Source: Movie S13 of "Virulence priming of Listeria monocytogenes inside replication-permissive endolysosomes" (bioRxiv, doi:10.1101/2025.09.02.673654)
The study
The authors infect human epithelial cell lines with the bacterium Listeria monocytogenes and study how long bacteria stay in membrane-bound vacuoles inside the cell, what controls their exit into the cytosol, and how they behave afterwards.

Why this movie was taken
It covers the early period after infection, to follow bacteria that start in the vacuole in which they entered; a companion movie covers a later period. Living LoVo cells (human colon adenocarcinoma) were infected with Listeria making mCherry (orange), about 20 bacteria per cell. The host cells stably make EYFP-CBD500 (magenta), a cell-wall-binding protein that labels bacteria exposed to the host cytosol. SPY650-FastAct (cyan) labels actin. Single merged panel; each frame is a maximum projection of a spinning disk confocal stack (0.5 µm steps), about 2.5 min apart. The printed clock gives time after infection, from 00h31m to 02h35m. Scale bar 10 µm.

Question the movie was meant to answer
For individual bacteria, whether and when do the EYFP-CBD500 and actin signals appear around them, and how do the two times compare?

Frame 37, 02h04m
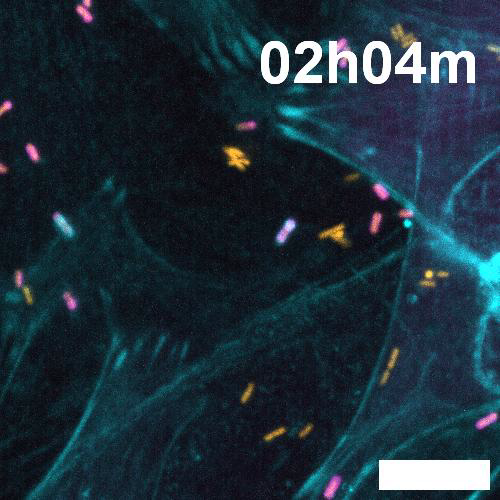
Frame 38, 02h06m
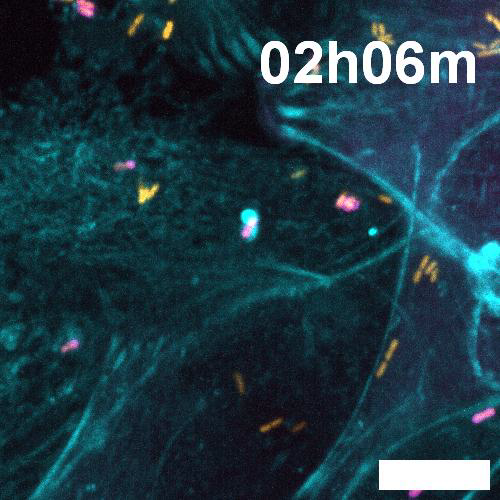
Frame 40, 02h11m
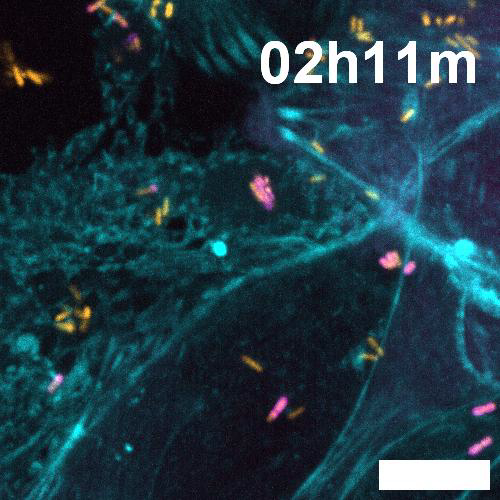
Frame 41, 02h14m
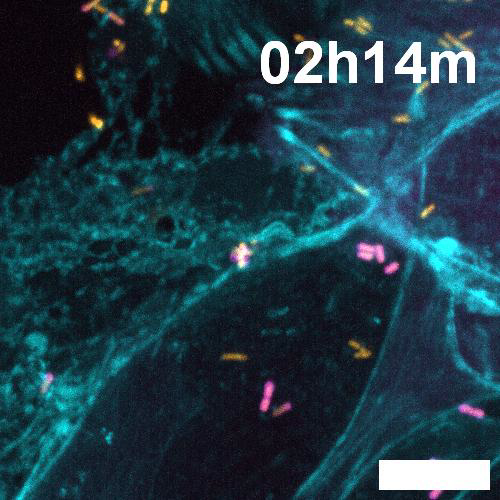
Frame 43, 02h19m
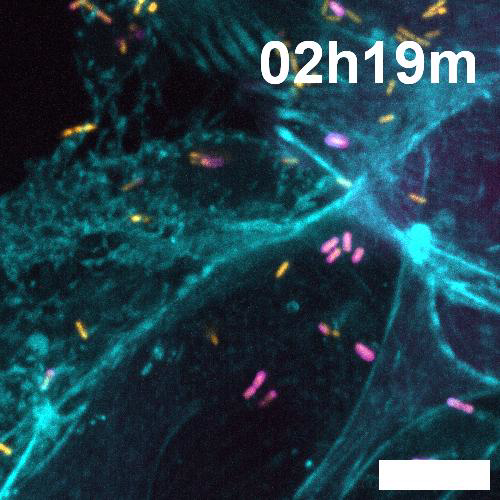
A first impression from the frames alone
The cell-wide event at 02h06m may be host cell lysis or permeabilisation, not only contraction. Seen: within one interval (frames 37 to 38) a nearly FastAct-free cell acquires a bright mesh, its upper margin pulls away, and a dark oval that is probably the nucleus later stands out. The mesh then coarsens and never returns to its earlier state. Several separate EYFP-CBD500-coated rods lie in or beside this cell at 02h04m. At 02h06m most can no longer be matched, and a compact coated group appears that then jumps several µm per frame without a tail. Inference: sudden membrane failure would explain brighter probe staining, collapse, loss of cytosolic crowding and freely tumbling coated bacteria together. Contraction alone explains the pull on the junction but not why coated rods become so mobile. Established: listeriolysin O can permeabilise host plasma membranes.

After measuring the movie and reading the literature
One infected cell abruptly collapses, probably leaking
In one infected cell in one movie, the cell tears back and turns into a bright actin mesh within two and a half minutes, and afterwards the three bacterial objects that could be followed in it lose the host-made coat that marked them as being in the cytosol, which suggests, without proving, that the cell burst or became leaky.

No membrane-integrity test exists for this movie, and the event is a single cell, so what follows is a likely reading, not a demonstration.

A thin, low-reporter LoVo cell carrying coated (cytosol-exposed) and uncoated Listeria changes completely between 02h04m and 02h06m. Its upper sheet tears back to bare glass and FastAct in the display jumps from 20 to 52, while three of three neighbouring regions stay within a few units. The signal becomes a coarse mesh around a smooth dark oval, probably the nucleus, and does not return in 29 min. Focus, gain and splicing do not explain it.

The first reader suggested lysis or permeabilisation. The proposed diffuse-EYFP test was run and is uninformative, because this cell was already at background. The bacteria offer an indirect test, since EYFP-CBD500 is made only by the host. The coat-to-mCherry ratio falls on three of three objects followed (1.34 to 0.27; 1.58 to 0.30; clump 1.11 to 0.33) and on none of three controls in the intact neighbour. A fourth coated object was lost from view. Raw colours agree for both single rods, and one coated rod in bright actin of a living cell keeps its coat.

Several measurements weaken this. Two actin-associated rods lost apparent coat before the event. The clump ratio is noisy and may be lowered by uncoated bacteria joining. In one control the coat signal itself falls from 102 to 60, its ratio rising only because mCherry fell more. The mesh keeps drifting, so it is not visibly frozen. Rod A is the cleanest case, and it is one bacterium.

The clump moves 2 to 7 um per frame without a tail, as bacteria loosened from, or lying on, a dead cell might. Lost cytosolic crowding is unmeasured. FastAct could brighten by easier entry from the medium (500 nM), but retraction also concentrates actin.

I put host opening at about 70%. The trigger is untested: listeriolysin O, inflammasome lysis and light damage are all open. Actin at the neighbouring junction, and the advance of neighbour signal, resemble closure around a dying cell.

No equal event was seen in four other movies, of which only S14 carries the reporter. In what I read, the paper does not mention it; Fig 6C uses this field but ends at 01h48m. Lytic death of Listeria-infected intestinal cells is known (PMC12759077). What is left as new is narrow: in one collapsed cell, the cytosol-exposure coat appeared to come off. An impermeant dye and the raw channels would settle it.

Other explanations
1. Living contraction or loss of adhesion without membrane opening, about 18%. For: junction pull, retraction fibres, neighbour actin cable, mesh still moving. Against: coat loss on 3 of 3 objects followed, no recovery in 29 min, loose clump.
2. Apoptotic or extrusive shrinkage with the membrane closed until late, about 10%. For: actin at the neighbouring junction brightens at f36, before the step, and neighbour signal advances into the site (red 16 -> 37). Against: no round fragmentation; nucleus-like oval stays smooth.
3. Focus shift, display rescaling or splice, about 2%. Against: 3 of 3 neighbouring regions unchanged.
For the coat loss alone: actin masking or clipping (one live rod in bright actin argues against; two pre-event rods argue for); EYFP quenching in an acidified cell; uncoated bacteria joining the clump; growth with unlabelled wall (one pole of rod B stays magenta, a check, but a five-fold fall in about 28 min is more than one doubling would give); wall shedding in gentamicin (25 ug/mL in imaging medium).

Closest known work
Nearest, PMC12759077 (opened, keyword passages): Listeria in human intestinal epithelial cells triggers NLRP6, caspase-1 and GSDMD lysis, propidium iodide rising from about 3 h, LDH release. Same: wild-type Listeria, intestinal epithelium, membrane opening within hours. Differs: NLRP6-induced HIEC-6, population readouts, no single-cell collapse or CBD coat.
PMC7580998 (opened, passages): same group, YFP-CBD in LoVo labels bacteria at vacuole rupture with high affinity; no host lysis or coat loss in the passages read.
PMC5874734 (opened, passages): review; LLO can cause necrosis, but the bacterium limits this.
PMC5671954 and PMC2869327: search results only, not opened.
Left as new: only the apparent coat loss on 3 objects in one collapsed cell.

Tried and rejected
Diffuse EYFP before and after: at background throughout, uninformative. Texture freezing as a death test: post-event correlation 0.73 at lag 1 but 0.07 at lag 4, so it does not show a static dead cell. Automatic step search: it missed this event among its top hits in the main movie and elsewhere returned vesicles, edges and vacuole rupture, so its negatives count for little. PFO movie S10 as positive control: too small and no CBD reporter. Coat-pixel totals fluctuate as the clump leaves and re-enters the stack; per-object ratios were preferred.

